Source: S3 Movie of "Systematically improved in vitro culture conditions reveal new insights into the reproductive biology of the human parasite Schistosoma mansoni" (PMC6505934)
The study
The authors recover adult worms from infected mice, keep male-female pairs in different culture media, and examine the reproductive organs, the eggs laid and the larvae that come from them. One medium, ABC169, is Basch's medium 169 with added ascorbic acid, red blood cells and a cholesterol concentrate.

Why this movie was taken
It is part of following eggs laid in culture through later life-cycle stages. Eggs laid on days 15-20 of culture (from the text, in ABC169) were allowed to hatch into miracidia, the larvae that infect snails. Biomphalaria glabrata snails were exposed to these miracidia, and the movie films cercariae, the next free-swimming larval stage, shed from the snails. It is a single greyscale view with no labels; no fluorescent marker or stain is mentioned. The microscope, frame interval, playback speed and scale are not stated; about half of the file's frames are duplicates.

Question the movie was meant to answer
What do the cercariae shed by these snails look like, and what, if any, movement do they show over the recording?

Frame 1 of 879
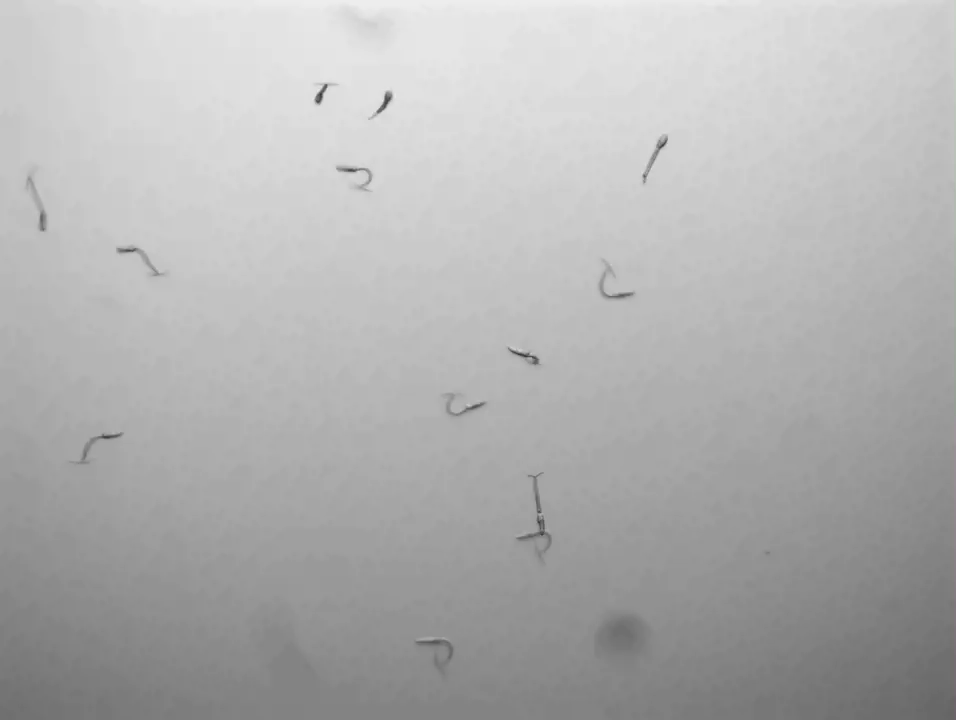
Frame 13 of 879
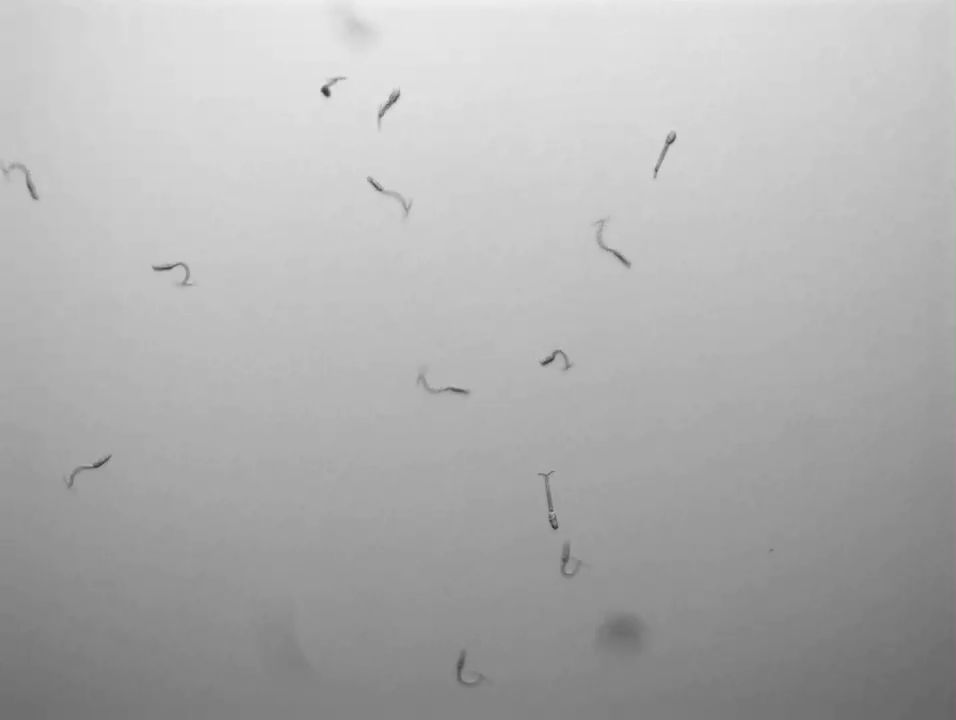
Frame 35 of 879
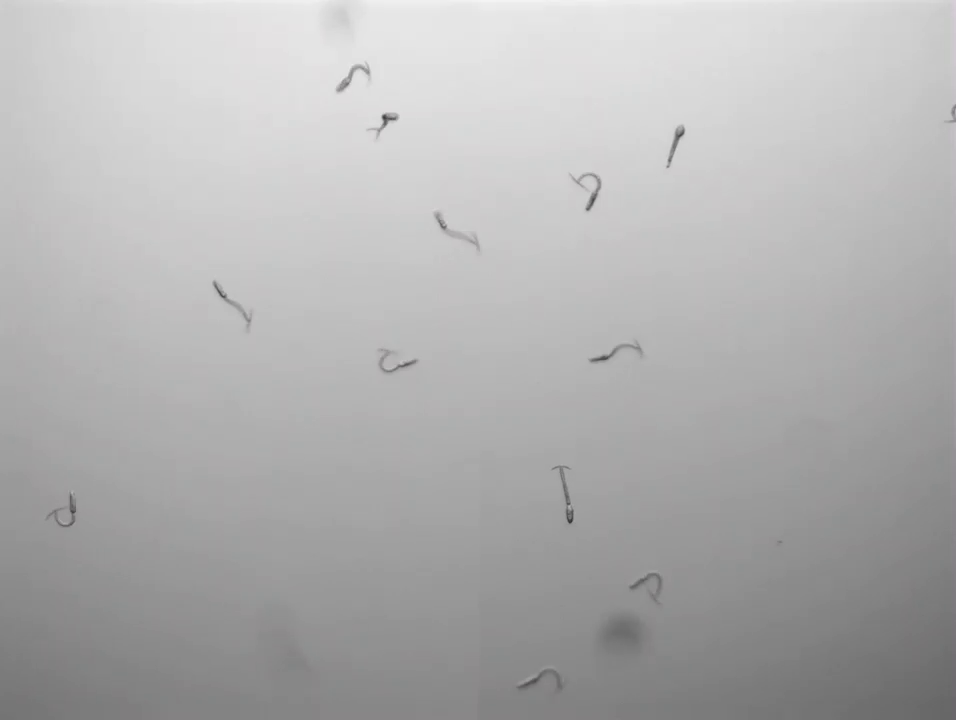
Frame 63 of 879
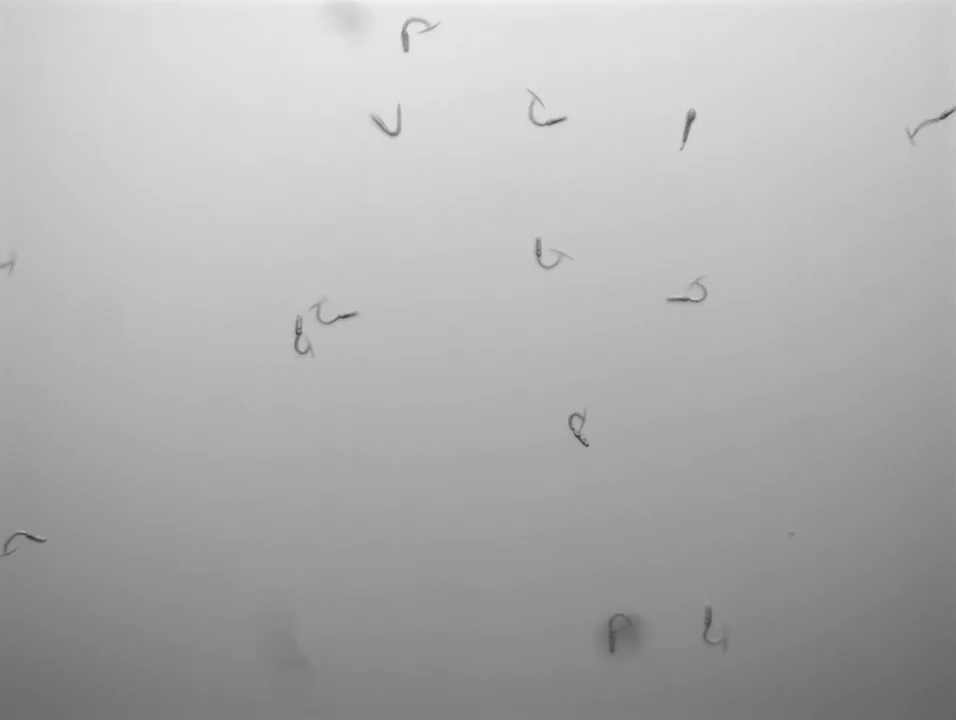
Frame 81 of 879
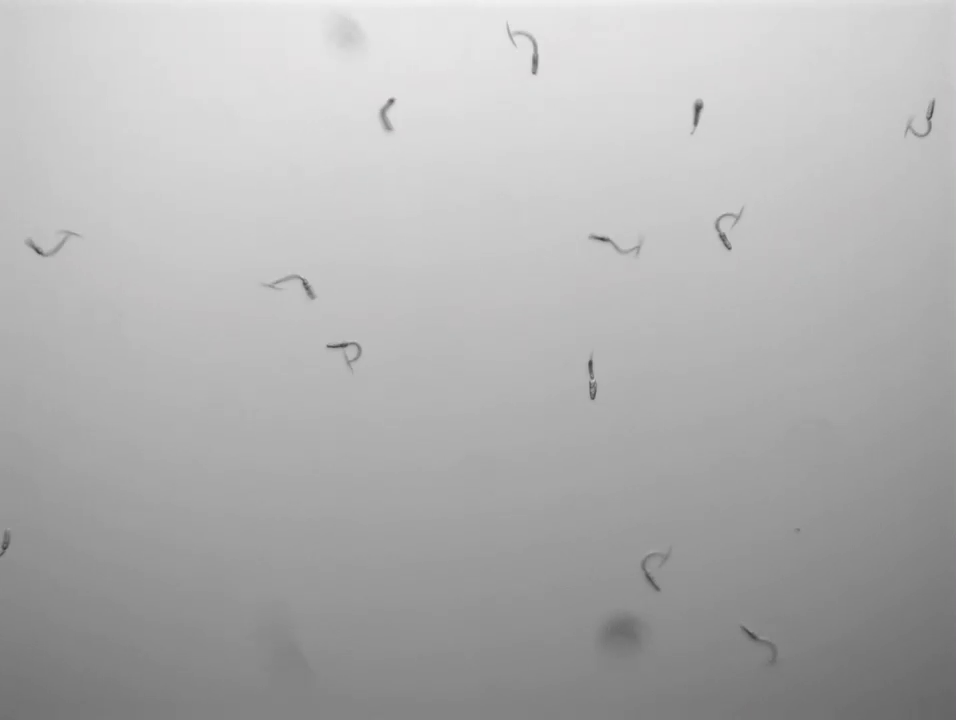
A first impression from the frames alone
Different swimmers mostly curve in the same rotational sense, counterclockwise on screen. The notes describe turning larva by larva and stress one looper. Linking larvae across the stills suggests a shared handedness. One larva can be followed heading right (26-35), up (63-101), left (125-176), down (201-211), right (251-276), up (327-352), left (377-402), down (452-481) and right again (527-552), about two counterclockwise turns. The upper-left looper turns the same way. Partial turns in this sense also appear in larvae going left-down-right at far left (125-276), left-down at upper left (141-226), left-down at right (176-302), up-left-down near the bottom (678-853) and left-down-right at upper right (753-879). Exceptions exist: some swim nearly straight, and the follower at upper left turns from right to down (539-628). Inference: a body or tail asymmetry, or swimming near a surface with a consistent roll, could bias turning. Rotating water is a weaker explanation, because resting larvae and the speck drift slowly and reorient far less. Circular swimming is known in these larvae; a shared handedness is not mentioned in the background.

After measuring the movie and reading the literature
Swimming fluke larvae curve mostly one way
In this one film, 22 of 29 swimming tracks of cercariae (the blood-fluke larvae that infect people) bend counterclockwise on screen, though a few strong turners carry much of the effect and the number of separate animals is uncertain.

The tests that would settle the cause cannot be run: this is the only film of cercariae, and its depth, camera side and scale are unknown. What can be tested is whether the larvae curve one way, and they mostly do.

Cercariae of Schistosoma mansoni swim tail first. I tracked them through all 440 decoded frames and measured signed turning while they swam. Of 29 tracks, 22 curve counterclockwise on screen, a net turn of about 2,800 degrees (p = 0.001 to 0.003). The two strongest loopers supply half of that; without them the bias remains (p = 0.004). The larvae named by the first reader turn as described, although one only slightly.

Several results weaken it. Before I limited the measure to swimming bouts, a choice made after looking, it was 20 of 35 tracks with p = 0.05. Some tracks may be one larva returning: pooled, 14 of 19 groups agree, significant by size of turn but not by count (p = 0.064). Among tracks in view together, which must be different animals, the majority is 7 of 12 at frame 71 and 7 of 8 at frame 601; none is significant by count. The hypothesis also came from these same frames.

Water rotation is the main outside cause to exclude. Resting larvae give 0.03 degrees per frame, upper limit 0.105, against about 1.2 in swimmers. A rotation of 0.2 would remove the significance, and only 11 resting segments set the limit. The sign is the same in all regions, times and headings, which argues against light, a wall or a single vortex. Miracidia show none (12 of 27); a bias of 38 degrees per track would have been seen, but a small one might not.

Mechanism is untested. A standing sideways bend of about 20 degrees should have been visible in well-sampled tracks and was not seen. A constant roll near the surface or floor, or a chiral beat, would fit but was not observed.

The source paper says only that two snails shed viable cercariae; Fig 2 and S3 Fig stop at eggs and miracidia. The nearest paper opened, PMC2632657, already describes circular swimming and corkscrewing; what is left as new is the shared sense. PMC9495596 reports an unsigned angular spread. Older behavioural papers were out of reach.

The claim is therefore limited to larvae in this dish, from at most two snails. Filming ordinary cercariae from above and below, at two depths, would test it.

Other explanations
1. Chance, or a few strong turners counted more than once: about 20%. For: same-frame counts of certainly distinct tracks are not significant by count, the hypothesis came from these frames, and the sign test after pooling is 0.064. Against: p = 0.004 without both loopers, and magnitude tests survive pooling.
2. Rotating water: about 8%. For: few resting segments, drift up to about 1 px per frame, and an assumed 0.2 deg per frame CCW rotation leaves only 16 of 29 (p = 0.29). Against: measured rotation lies below 0.2, and resting axes do not turn CCW on average.
3. Linking or smoothing error: under 3%. Against: projections and frame sheets trace the same arcs; miracidia show no bias.
4. Response to light or a wall: under 5%. Against: same sign for all headings and regions.
5. A trait of this parasite clone, a sub-case of the larvae's own bias. Cannot be tested: only two snails shed viable cercariae.

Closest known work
Nearest opened: PMC2632657 (passages). It classes S. mansoni and S. rodhaini cercarial swimming and includes a tail-first 'circular line' in a definite circle, spin and corkscrew. Same: circling and rotation about the axis. Left as new: a preferred sense of turning across larvae; none is given in the passages read.
PMC9495596 (passages): tracks S. mansoni cercariae and reports velocity and angular SD, an unsigned spread. Same: tracking of heading. Differs: no left-right sign in the passages read. It cites Brachs and Haas 2008 on swimming, not available to me and unchecked.
PMC4890892 (word search, no match): tail electrical activity in marine cercariae.
PMC7834020 (abstract only) and PMC10729817 (abstract only): analogies in Helicobacter near surfaces and human sperm rotation.
The T-swimmer fluid-mechanics work, known from memory, was searched for and not found.

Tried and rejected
All-motion measure, including drifting and some blurred bodies: weaker, 20 of 35 tracks, p = 0.05; the swimming-bout measure was adopted afterwards. Standing bend as cause: no relation, with the measure checked on synthetic larvae. Uniform drift and affine flow: do not remove the bias; an assumed rigid rotation of 0.2 deg per frame does, but exceeds the measured limit. Region, time, heading, speed: no reversal. Processing bias: absent in miracidia. Counting only certainly distinct animals: same direction, too few for significance by count. First segmentation gave no output.

